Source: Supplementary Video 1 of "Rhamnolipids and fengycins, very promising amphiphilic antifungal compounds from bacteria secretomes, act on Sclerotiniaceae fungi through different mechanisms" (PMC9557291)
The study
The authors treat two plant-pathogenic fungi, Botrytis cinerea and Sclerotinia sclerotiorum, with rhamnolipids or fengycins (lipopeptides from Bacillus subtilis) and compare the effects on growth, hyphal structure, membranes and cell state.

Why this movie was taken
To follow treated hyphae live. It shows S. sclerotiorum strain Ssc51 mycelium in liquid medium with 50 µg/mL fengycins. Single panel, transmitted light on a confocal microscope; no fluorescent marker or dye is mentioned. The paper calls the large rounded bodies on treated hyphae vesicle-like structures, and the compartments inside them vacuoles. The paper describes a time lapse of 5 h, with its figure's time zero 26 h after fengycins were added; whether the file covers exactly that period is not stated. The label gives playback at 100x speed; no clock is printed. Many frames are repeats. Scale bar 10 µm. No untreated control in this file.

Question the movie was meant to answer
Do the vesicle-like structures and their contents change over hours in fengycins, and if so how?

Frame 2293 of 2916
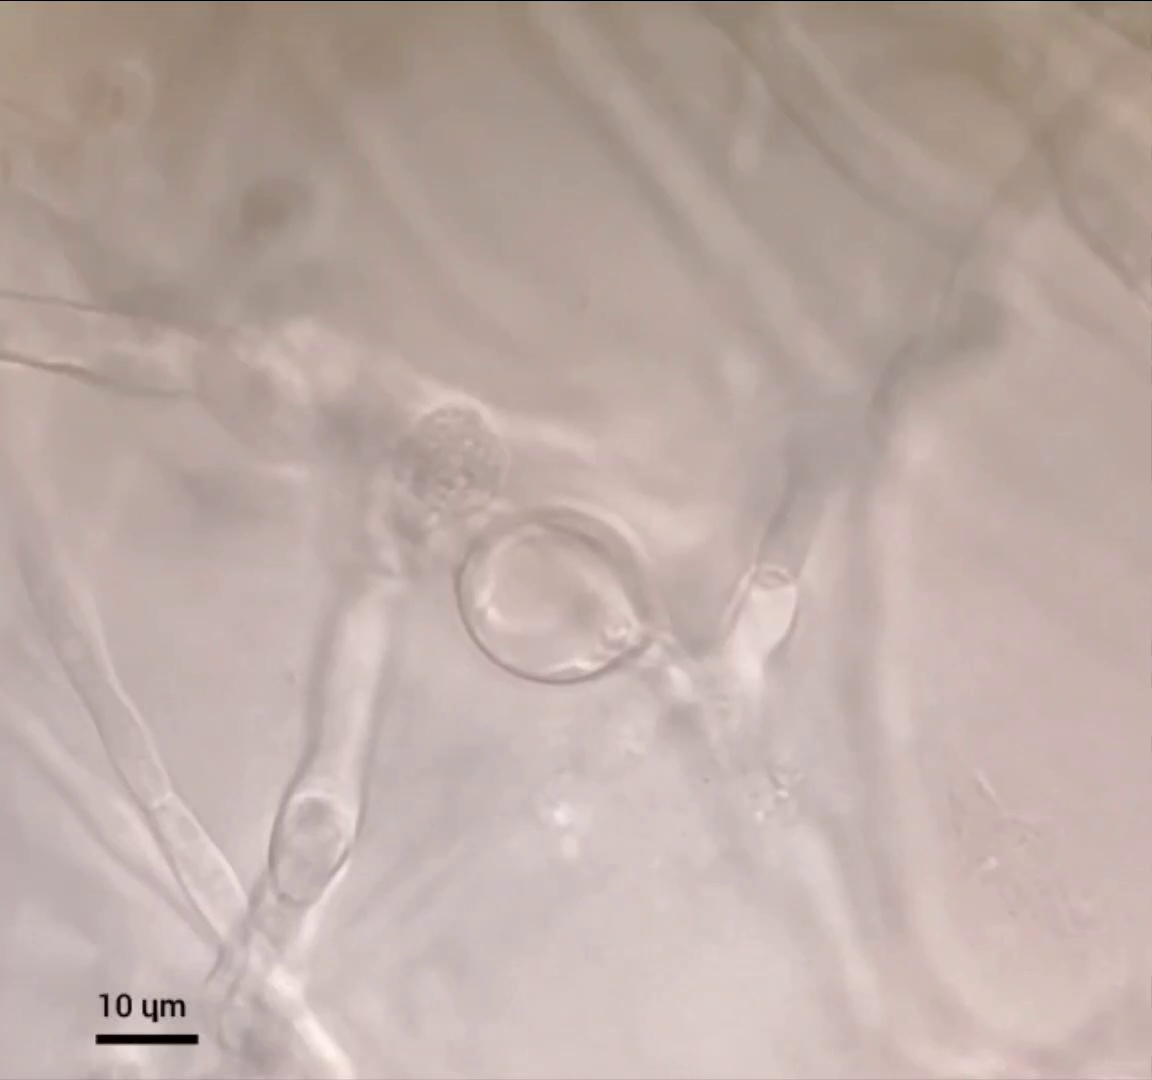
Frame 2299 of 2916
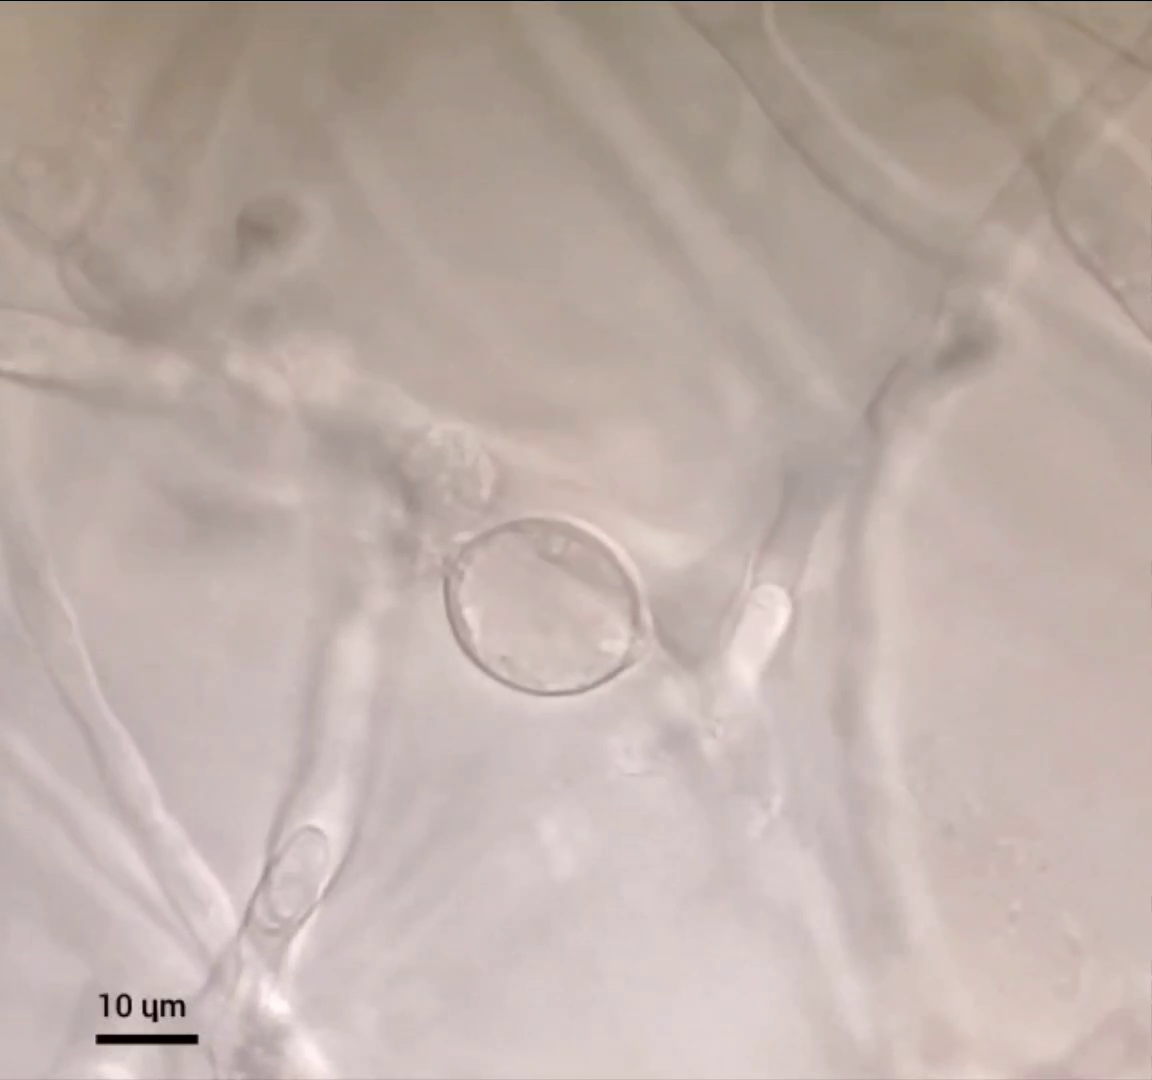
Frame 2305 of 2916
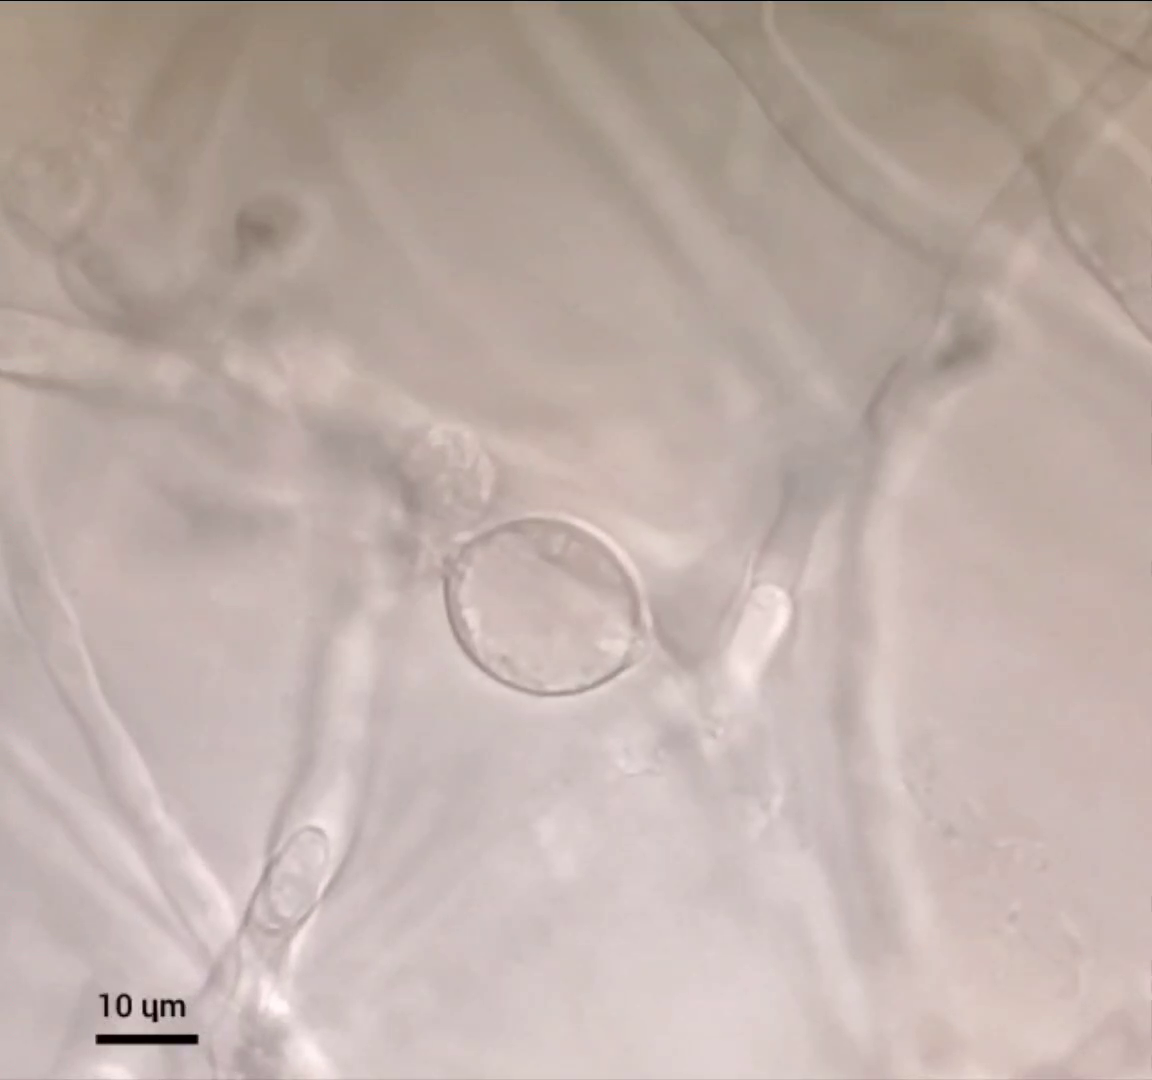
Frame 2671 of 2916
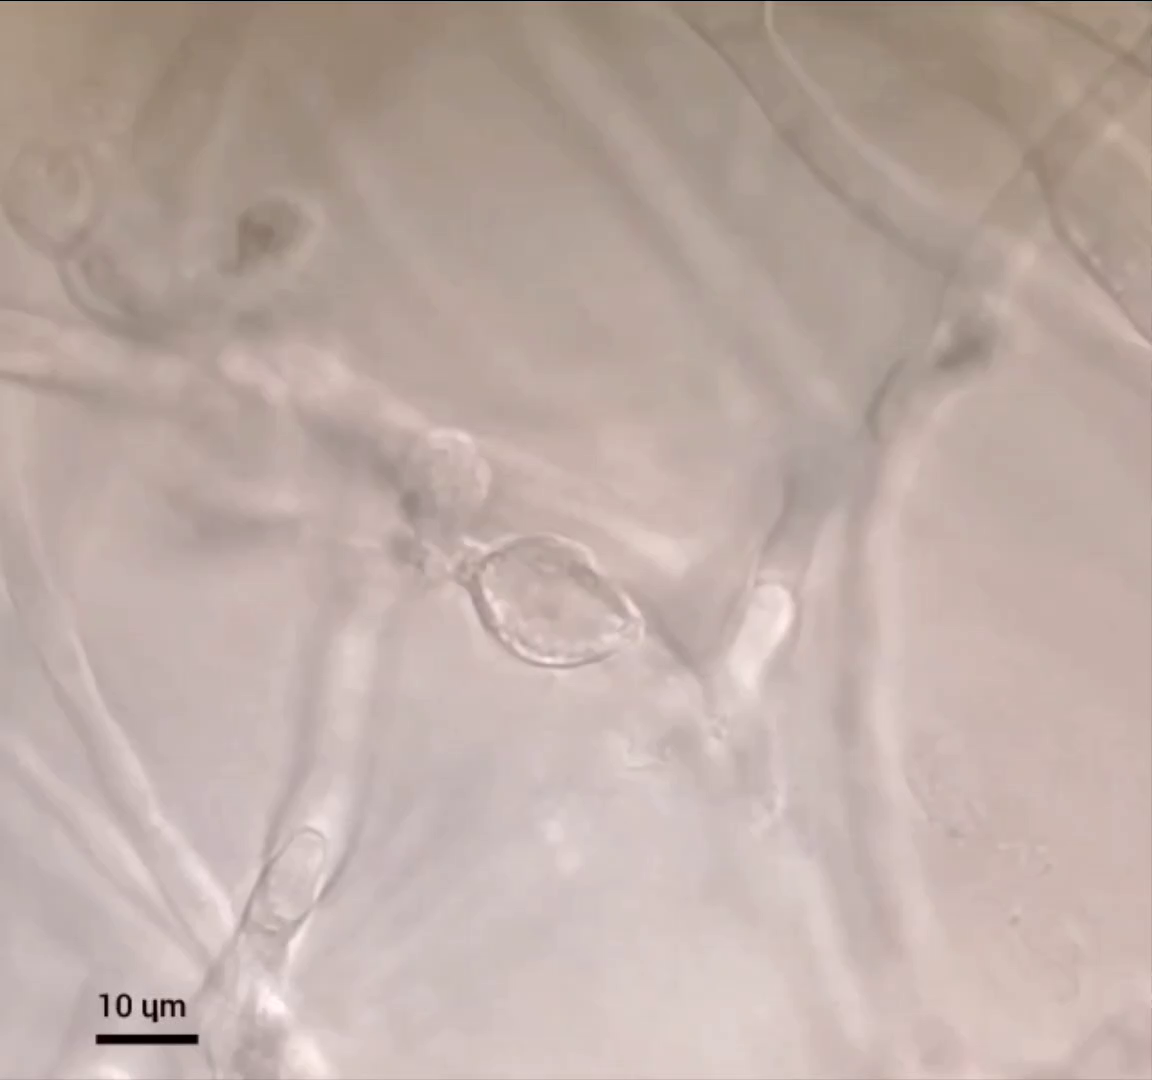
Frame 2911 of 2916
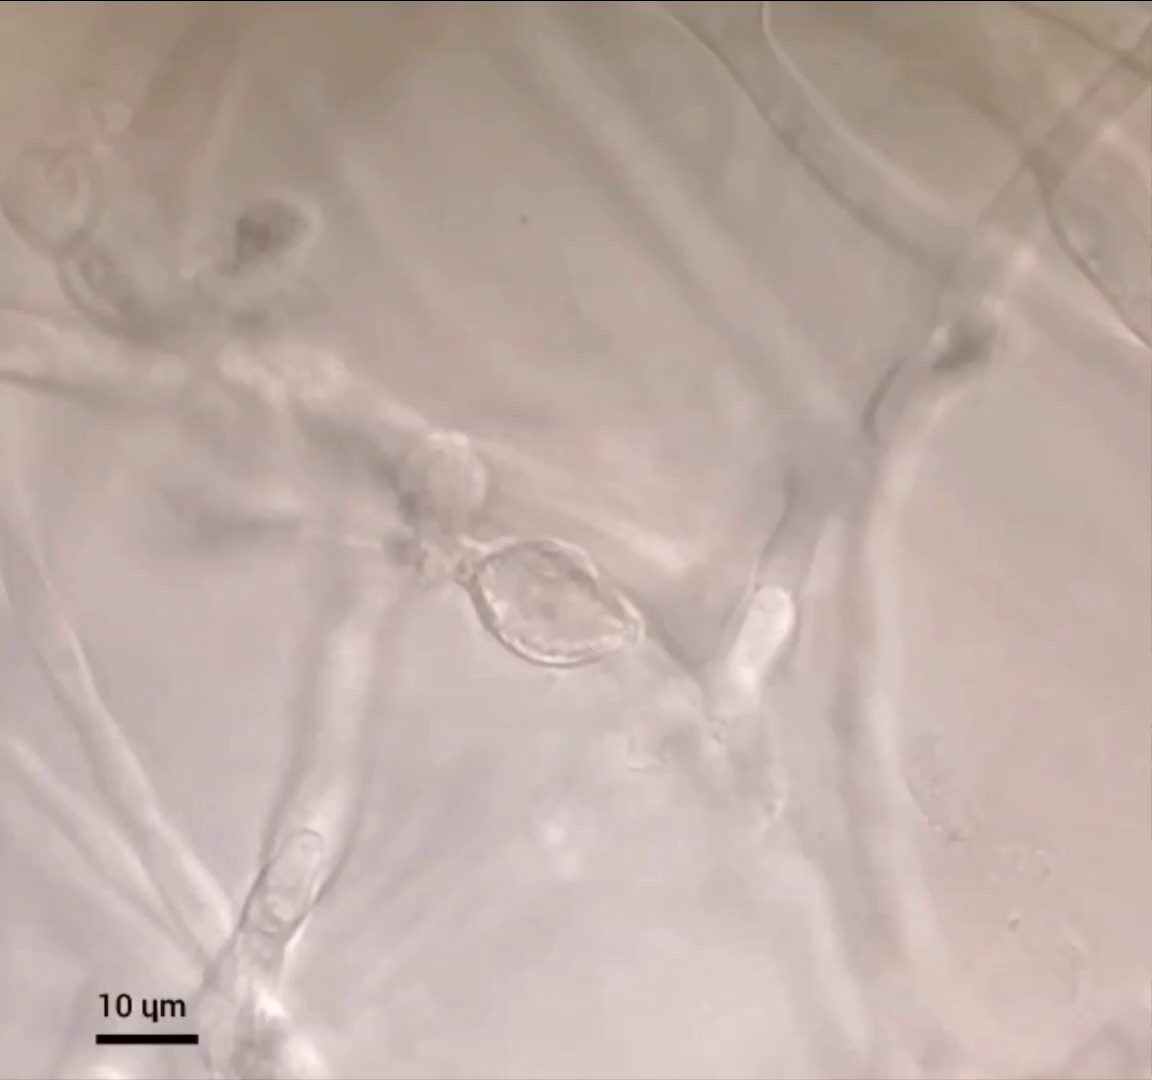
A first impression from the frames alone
Two-phase deflation: both axes recoil first, then the structure only flattens, with no visible ejection. Seen: the taut outline holds to about frame 2495. By frame 2578 both length and width have fallen by roughly 15–20%. After that the length barely changes while the width falls a little more, the upper edge becomes uneven, and the form stays lemon-shaped to the end. Nearby hyphae keep their size. Inference: near-proportional shrinkage followed by uneven flattening is what an elastically stretched envelope does when pressure falls, first recoiling to its unstressed area and then buckling. That would make the wall of these vesicle-like structures unusually compliant, or very thin. The outline follows the contents, unlike classic plasmolysis, where the membrane pulls away inside a full-sized wall.

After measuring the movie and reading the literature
A swollen fungal cell shrinks, keeping its granules
In one fengycin-treated fungal cell (1 of 1 followed through deflation), the swollen body shrank smoothly by nearly a fifth along both visible axes with granules still inside and then flattened and dented, which looks more like an elastic envelope losing pressure than an abrupt burst, although a small leak at one end cannot be excluded.

Scope first: one deflating body, one movie, no wall label, no z-stack, no untreated control. Mechanism is inferred.

Fengycin makes Sclerotinia hyphae form large rounded bodies, which the source paper says burst with total leakage of cytoplasm. I measured how the central body ends. It had grown slowly, from roughly 230 to 270 um2 in section (early contours are less certain), and was steady until about frame 2490.

It then shrinks in two overlapping stages. Long and short axes fall together to 0.84 and 0.82 at frame 2566, still fitting an ellipse; tracking of the poles gives 0.86. Perimeter is down 22% by 2596 with a convex outline. After 2601 pole-to-pole length stays near 0.84-0.86 while the short axis falls from 0.75 to 0.65 and one edge dents. The short axis leads slightly throughout. The final section, about 144 um2, is below the size at frame 1.

Focus controls are stable and the big splice is earlier. Rim granules keep their pattern, drifting 5.5 degrees. No shell is visible at the old outline and the left neck is pulled toward the body, which speaks against retraction inside a full-sized wall.

Is anything expelled? The neighbouring left body ruptures at 1161-1171 with an obvious rounded mass, and the difference measure detects it. Around the central body there is no such mass, and granules remain. But at the left neck and adjacent remnant, change remains even after alignment; distant controls show some too, less. A small leak or ejection there is therefore possible. 'Total leakage' is too strong for this body, as the paper's Fig 3G also shows granules inside; 'no ejection' is too strong as well.

Best reading: gradual loss of pressure from a stretched elastic envelope, probably wall, through leaky membrane or a small opening. Dye uptake by such bodies elsewhere in the paper fits. The proposed unusually compliant wall is unsupported: stretch released is about 19-22%, whereas 30% is used for normal fission yeast walls. A wall-poor protoplast is the main rival.

Of two bodies that end in this field, one deflates and one ruptures, so no rule follows. Elastic shrinkage of fungal walls and fengycin swelling are both known; what remains new is this time course in a single cell. Searches found no live equivalent. Calcofluor plus membrane dye in 3D during deflation would decide.

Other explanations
A) Wall-poor protoplast draining, with membrane folding or internalised: 20%. For: 'protoplast balls' after treatment in another fungus (PMC9130778). Against: attached at both poles, pulls neighbours. Not excluded without a wall label.
b) Small burst or leak through the left neck, the paper's 'burst' in weaker form: 15% as an alternative to membrane leakage; it is compatible with elastic recoil. For: residual at neck and remnant after alignment, simultaneous with shrinkage. Against: no mass like the left body's, granules stay. 'Total' leakage of cytoplasm is contradicted by the retained granules.
c) Protoplast retraction inside a transparent full-sized wall: 7%. Against: featureless old outline, neck moves with the rim. An index-matched thin wall is not excluded.
d) Rotation, focus or contour artefact: 3%. Granule drift is only 5.5 deg in plane, focus controls stable. Rotation about the long axis is not directly measured.

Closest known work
Nearest: PMC9557291 (source, opened in passages), same body and endpoint, called a burst. Left as new: the time course (near-proportional shrinkage, then flattening with granules kept) in one body.
Nearest on mechanics: PMC10274794 (opened in passages), fission yeast walls with 30% elastic strain, from dimensions on lysis. Same: fungal envelope recoils when pressure is lost. Differs: untreated yeast, no ballooning.
PMC6763471 (opened in passages): budding yeast model, ideal-elastic shrinkage within seconds of hyperosmotic shock. Differs: model, osmotic shock.
PMC9130778 (opened in passages): lipopeptide-treated Alternaria, swollen sacs, protoplast balls and shrinkage; endpoints only.
PMC6122000 (opened in passages): fengycin-swollen Magnaporthe with grooved surface and lost cytoplasm; endpoints only.
PMC8441496, PMC6028715 (opened in passages): membrane or organelle damage in Botrytis by fengycin H or mixed lipopeptides. PMC6637909 (opened in passages): yeast secretions, vacuolated swollen Botrytis; less close.
Searches gave no live two-phase deflation, by title and abstract only.

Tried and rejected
Contour run with wrong centre, discarded. Texture-map ejection test failed its positive control (left leak -0.17), replaced by a check. Claim in my first draft that left-neck change is displacement only: withdrawn, residual remains after alignment. First-draft statement that control neighbours move under 2 px: narrowed, left hypha shifts up to 9 px and lower-left cell 2-3 px under the later measure, while patch registration gave 4.6 and 1.9 px. Full-outline Fmax after 2566 not used because the contour drops the right nub. Ghost wall at old outline: none seen. Return to starting size: deflated area is below frame 1, so it goes past the size at movie start; the unswollen hyphal size at this site is unknown. Real duration not measured: at 100x and an assumed 30 frames/s, 70-90 frames would be about 4-5 min; the true rate is not given.

